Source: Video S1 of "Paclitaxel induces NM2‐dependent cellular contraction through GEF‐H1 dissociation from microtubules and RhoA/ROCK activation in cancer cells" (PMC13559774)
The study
The authors treat cultured cancer cells with drugs that act on microtubules or on tubulin acetylation, and ask what these do to GEF-H1, a RhoA activator that can bind microtubules, and to actomyosin contractility.

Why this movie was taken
It is the vehicle (DMSO) control for the drug movies. A live U2OS osteosarcoma cell on fibronectin expresses mCherry-α-tubulin (magenta, microtubules) and GFP-GEF-H1 (green); overlap looks white or grey. Single panel, TIRF microscopy, so only a layer about 100 nm deep next to the coverslip is lit. The methods give one image every 30 s; 121 frames would then be about 60 min, but no clock is printed and the paper says imaging went on for two hours after treatment. The frame of DMSO addition is not marked. No scale bar in the frames.

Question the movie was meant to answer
Where is GEF-H1 relative to microtubules in a vehicle-treated cell, and does either signal change over time?

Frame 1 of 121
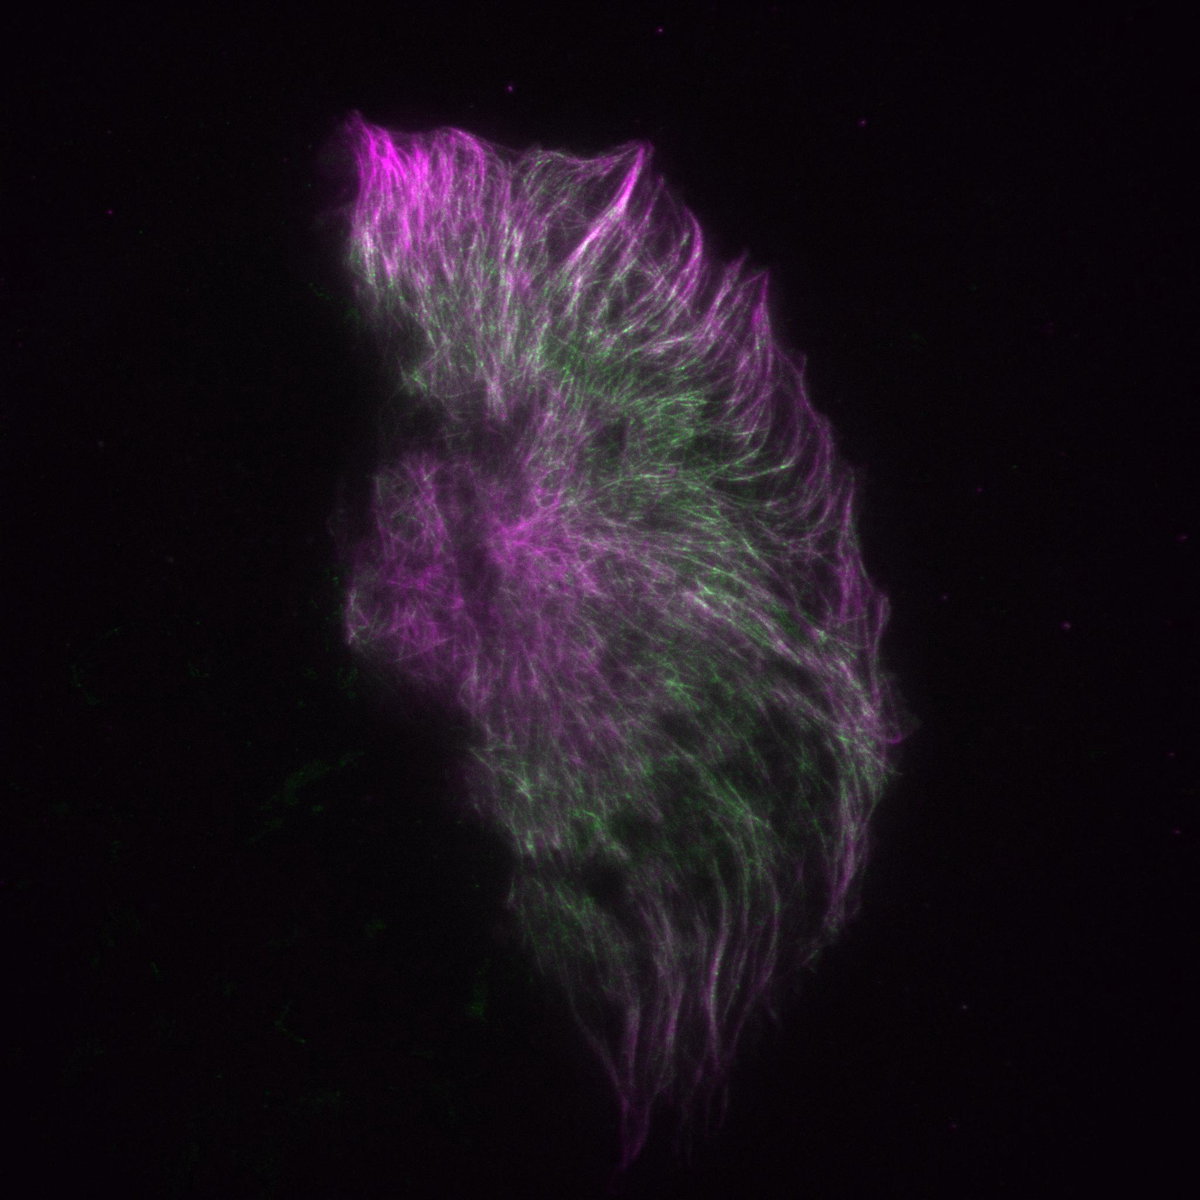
This U2OS cell holds much of its visible GEF-H1 on microtubules, the placement expected when most of the RhoA activator is kept inactive. From other work, microtubule-bound GEF-H1 is largely autoinhibited; when microtubules depolymerise it is released, loads RhoA with GTP and, through ROCK, drives myosin II contraction. The drug movies ask whether that store can be shifted; this vehicle control asks whether it stays put without a drug.

Microtubules are abundant and intact, fanning out from a dense hub, probably around the centrosome, to a broad convex edge. There they bend and gather into pointed corners, probably where the edge is anchored to fibronectin. The opposite side is concave, so the cell looks spread and polarised, though one frame cannot show migration.

GEF-H1 forms filamentous streaks along microtubules, strongest relative to tubulin in the zone between hub and edge. Tubulin dominates at the hub and in the outermost bundles, so GEF-H1 probably coats the network unevenly, favouring some microtubules or segments. Unequal channel scaling, or TIRF missing microtubules that rise off the coverslip, could exaggerate this. GEF-H1 diffusing in the cytosol is poorly resolved here, and RhoA activity is not reported at all.

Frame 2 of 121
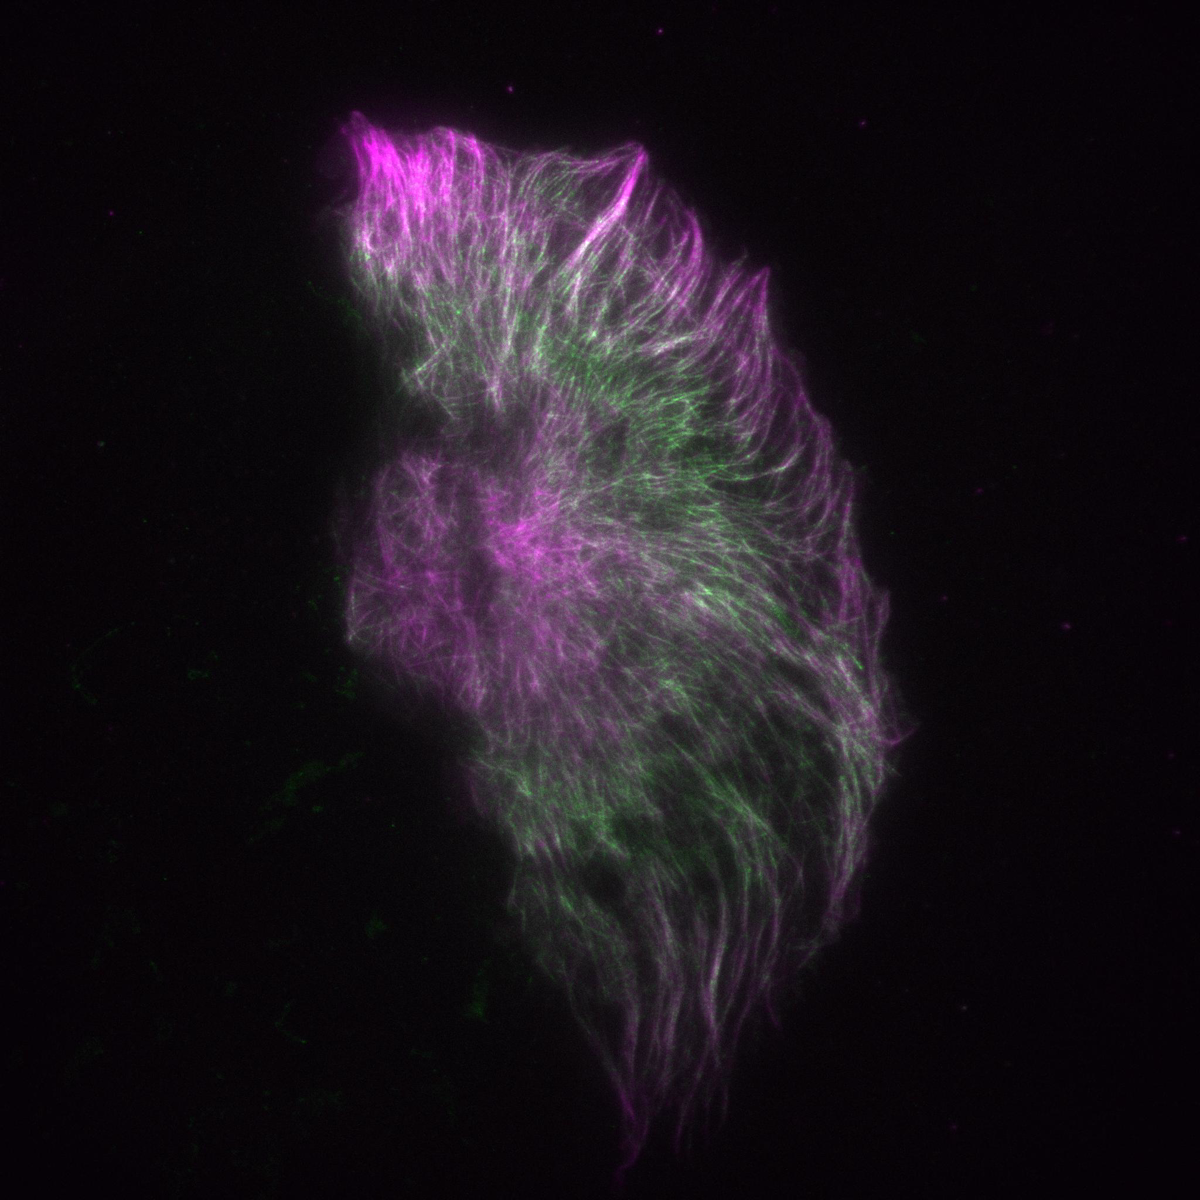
The cell keeps its GEF-H1 store on microtubules while the network remodels only in detail. About 30 s have passed if the stated interval holds. GEF-H1 streaks remain strongest relative to tubulin between hub and convex edge, and tubulin still dominates the hub and the corner bundles. The uneven coating therefore persists across two frames, so it is not a one-frame fluctuation, though it could still partly reflect channel scaling.

The corner bundles and cell outline hold their places, so there is no visible contraction or spreading. Between them, some fine filaments shift or change course, including near the concave side. This fits ordinary dynamic instability plus bending and sliding; from other work, plus ends can grow or shrink by micrometres in this time, but single ends cannot be followed here.

Both signals look slightly brighter and hazier, more likely a small change in focus or TIRF depth than new polymer or GEF-H1 recruitment.

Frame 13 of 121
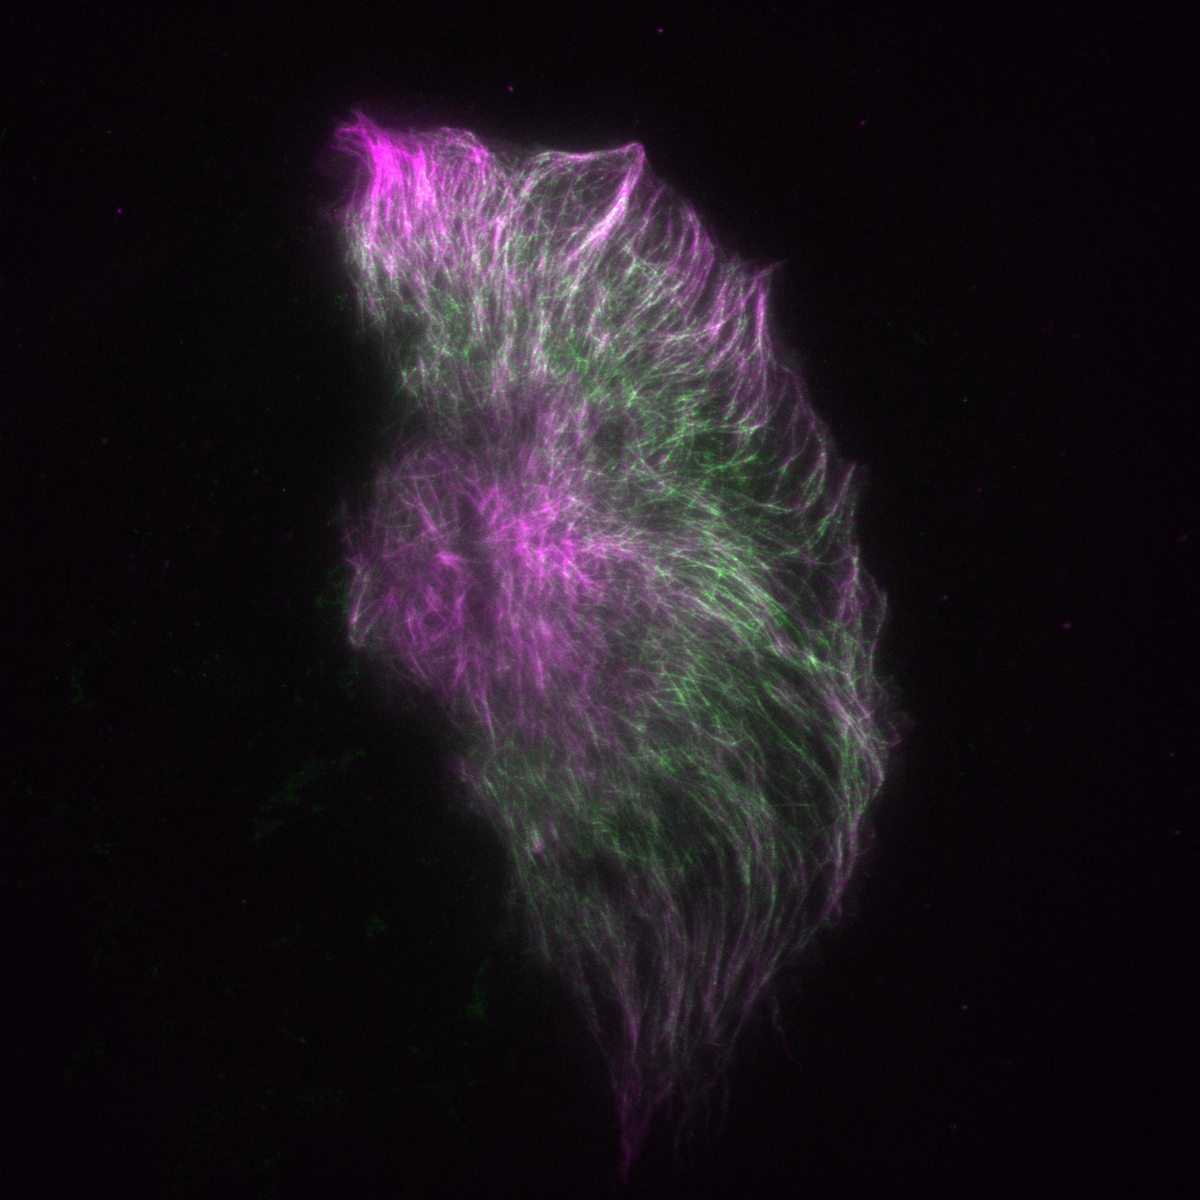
The cell keeps GEF-H1 on its microtubules while the network beneath it reorganises, so the store looks stable but its track does not. Over about 5.5 min, if the stated interval holds, the fine filaments change course almost everywhere and the bundles between the convex-edge corners loosen and bend differently. Along the convex margin below the outer corner, the GEF-H1:tubulin ratio rises by about a quarter: tubulin falls by roughly a tenth while GEF-H1 rises by as much. Poorly coated microtubules have probably left this strip while better coated ones moved in or gained GEF-H1; these frames cannot separate the two. This happens without any drug or vehicle label, so it is part of the cell's own baseline.

Around the hub, tubulin fills more of the gap toward the upper fan, and GEF-H1 there rises almost in proportion. Microtubules have probably grown or settled into the TIRF layer, bringing their light coat with them. The hub itself stays GEF-H1-poor, so the uneven coating persists.

The main corners and overall outline stay nearly fixed. There is no bulk loss of microtubules or visible retraction, and thus no sign of large-scale GEF-H1 release, though RhoA activity remains unmeasured.

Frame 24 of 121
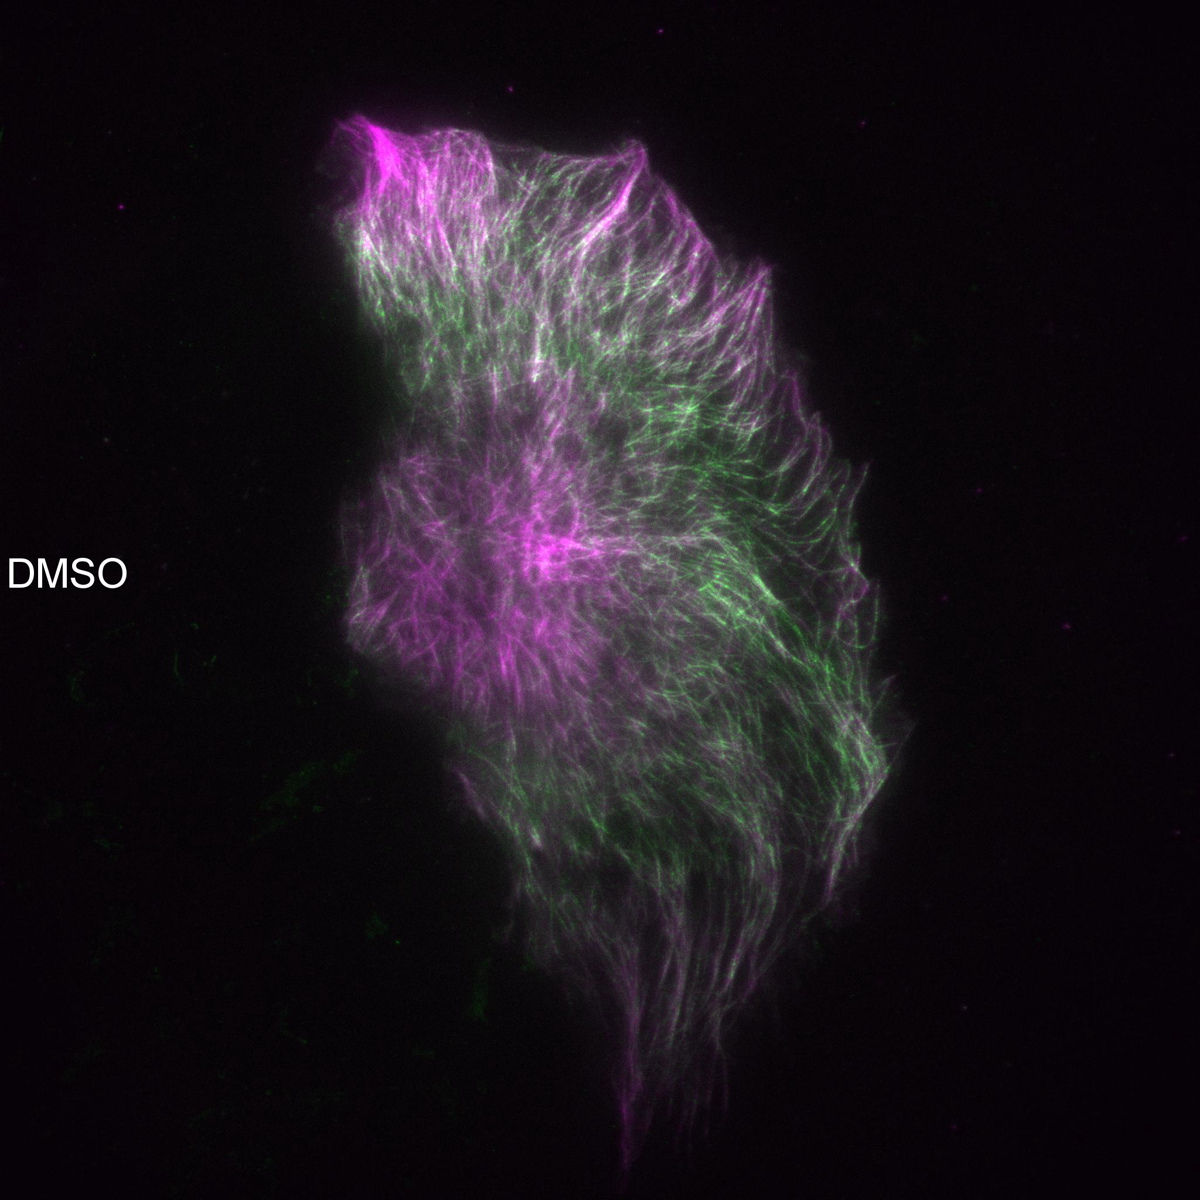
The cell receives the vehicle, as the DMSO label appears at frame 15, two frames after the last note, and over the 4.5 min or so since then it keeps its GEF-H1 on microtubules. This confirms the condition and makes the earlier notes a pre-treatment baseline. GEF-H1 streaks still run along filaments between hub and convex edge, tubulin dominates the hub, and neither signal jumps at the label, so DMSO triggers no visible mass release.

The network keeps turning over as it did before. Along the convex margin, tubulin thins further while GEF-H1 stays level, so the GEF-H1:tubulin ratio climbs by about another tenth. That rise began before the label and does not speed up after it, so the vehicle is an unlikely cause. Around the hub, microtubules converge more clearly on one focus, with a ray toward the convex edge, which supports a centrosomal origin without proving it. The tubulin gained above the hub is retained, although small dark gaps move within it. The dense bundle at the uppermost corner narrows, and another corner's bundle splays, probably as microtubules bend, slide or shrink.

The corners and outline hold with only slight local reshaping, so no strong contraction is evident, though neither force nor RhoA activity is measured.

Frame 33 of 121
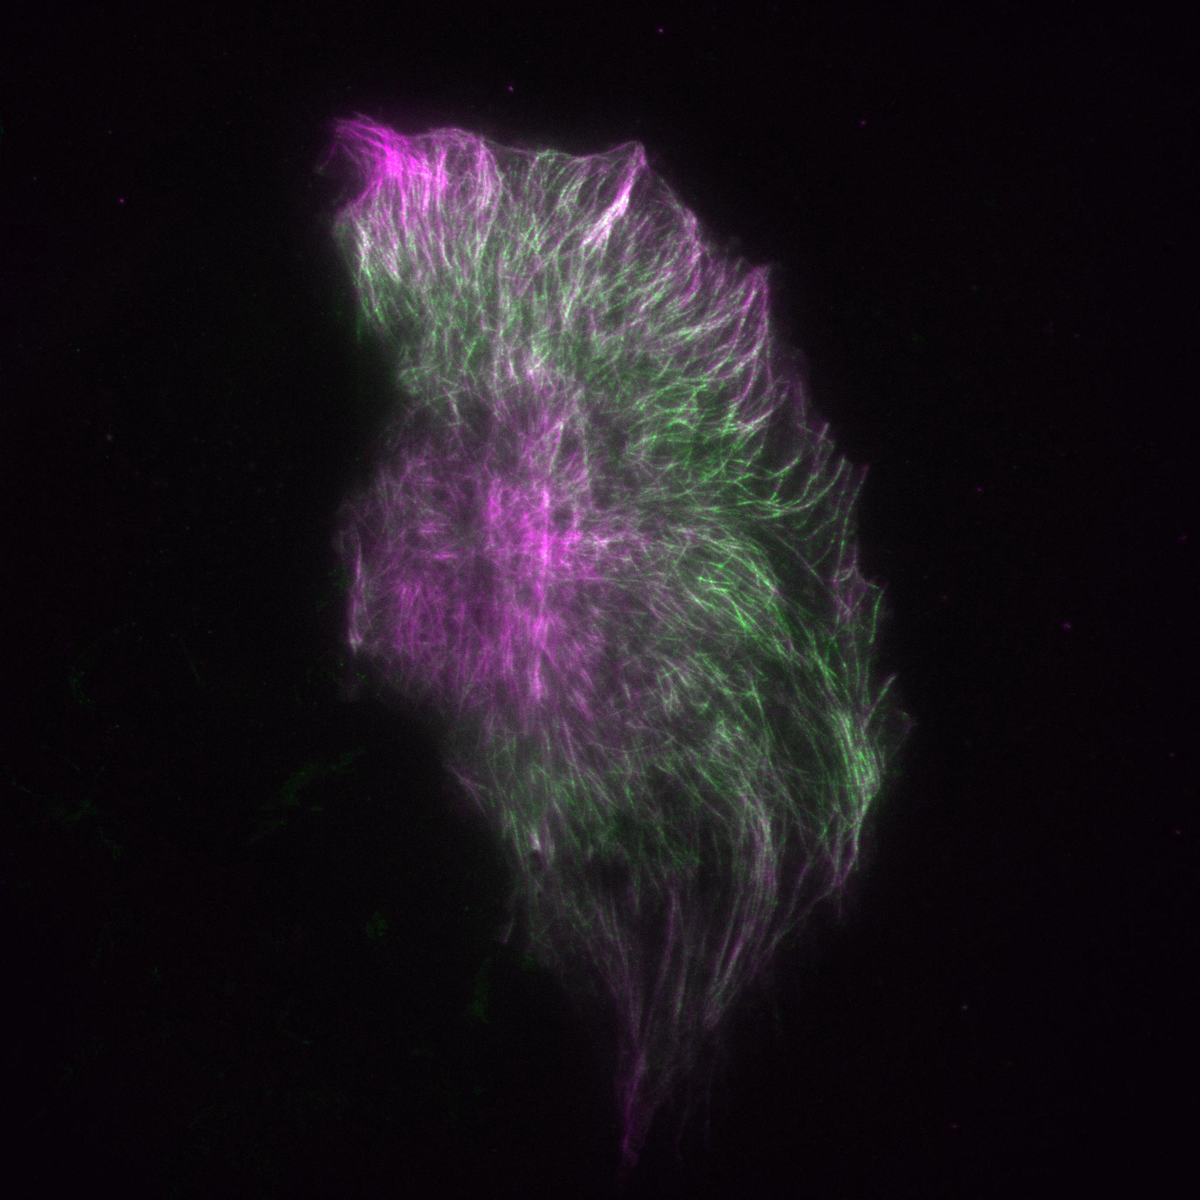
With the vehicle, the cell still keeps GEF-H1 on an intact, remodelling network over about 4.5 min, if the stated interval holds. GEF-H1 continues to mark the curved microtubules just inside the convex edge strongly relative to tubulin, and its streaks there look more continuous. The ratio rises only slightly more, and both signals fall by roughly a tenth in the margin strip itself. The cell has probably lost or moved poorly coated microtubules from this zone rather than loaded new GEF-H1 onto it. The periphery is therefore not always GEF-H1-poor, although the corner bundles remain tubulin-dominated.

At the hub, the compact tubulin focus with its ray toward the convex edge gives way to a streak along the cell's long axis. Microtubules there have probably shifted or reoriented, so the focus alone is a weak guide to the centrosome. Small round gaps beside it deflect filaments, possibly around vesicles or vacuoles.

Microtubules in the narrow tail thin and draw back slightly, and their GEF-H1 dims in step with tubulin, which fits coated microtubules being lost or lifting from the TIRF layer, not GEF-H1 leaving them. The main corners hold, so there is no sign of whole-cell contraction.

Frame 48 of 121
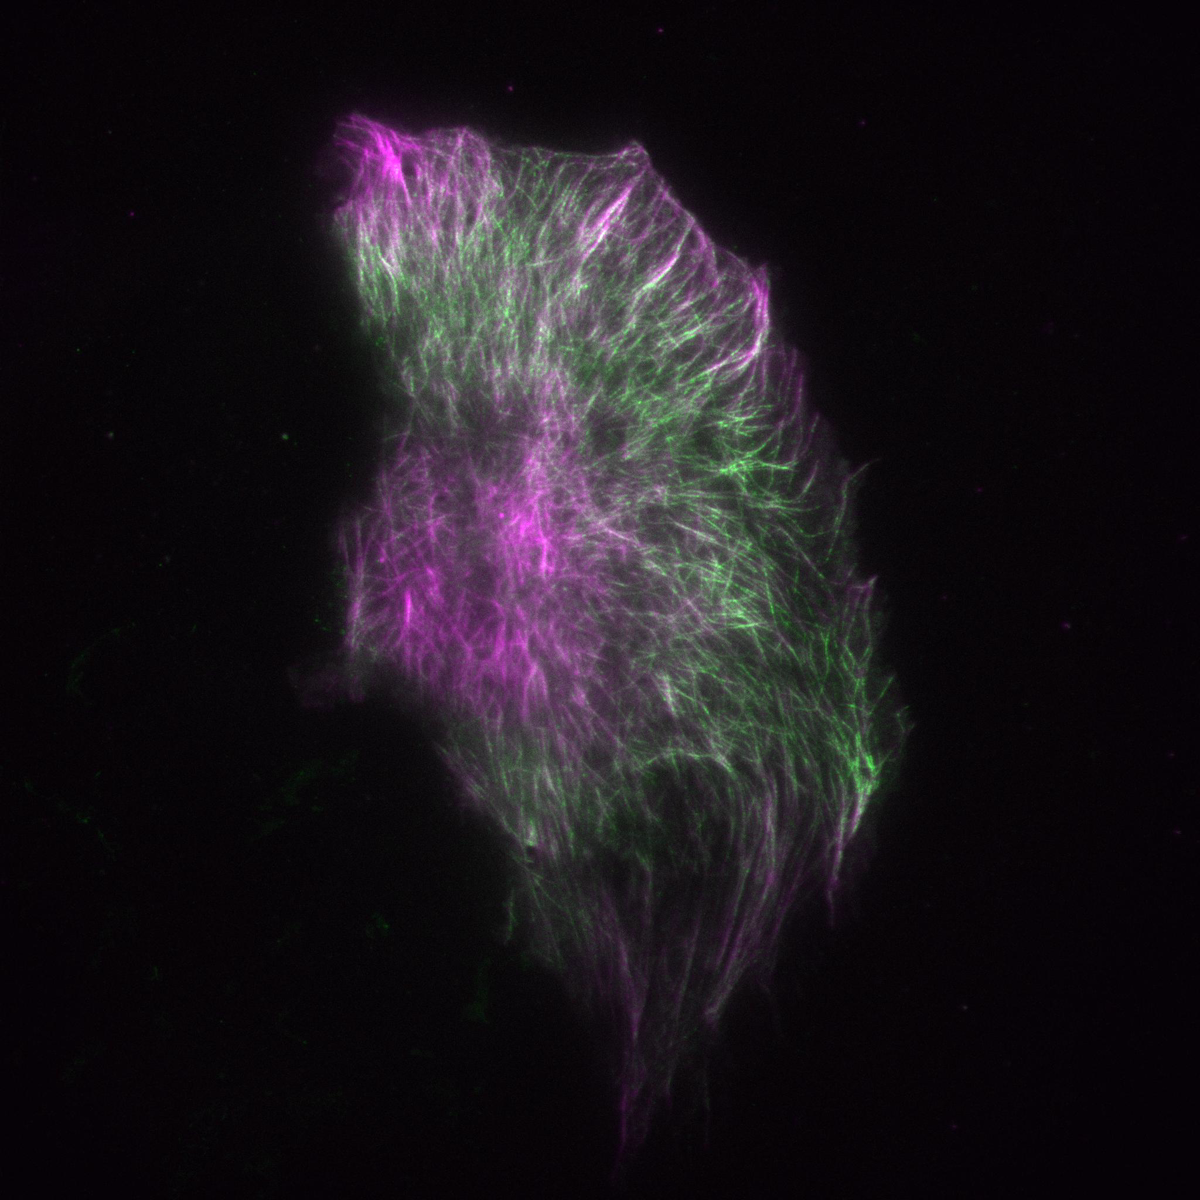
The vehicle-treated cell keeps its GEF-H1 on its microtubules for another 7.5 min or so, if the stated interval holds, while the tracks carrying it are rearranged. The long, curved GEF-H1 streaks inside the convex edge give way to shorter ones that cross and point more outward. Only the arrangement has passed: the GEF-H1:tubulin ratio just inside the edge stays as high as at frame 33. GEF-H1 remains strong in this zone and sparse around the hub.

Microtubules gather into a thicker, hooked bundle at one convex-edge corner, probably because they bend or are swept together by actin flow against an anchored edge. The hub's long streak shortens, and fine filaments become clearer below it.

A gap with few microtubules opens between the GEF-H1-rich lower margin and the tail, and both signals fall by about a tenth to a sixth in and around it. Microtubules there are probably shrinking, sliding away or lifting with the membrane out of the TIRF layer.

A faint tubulin-containing flap appears on the concave side, probably a small protrusion or a piece of membrane settling into the TIRF layer. The corners hold, so there is no sign of whole-cell contraction.

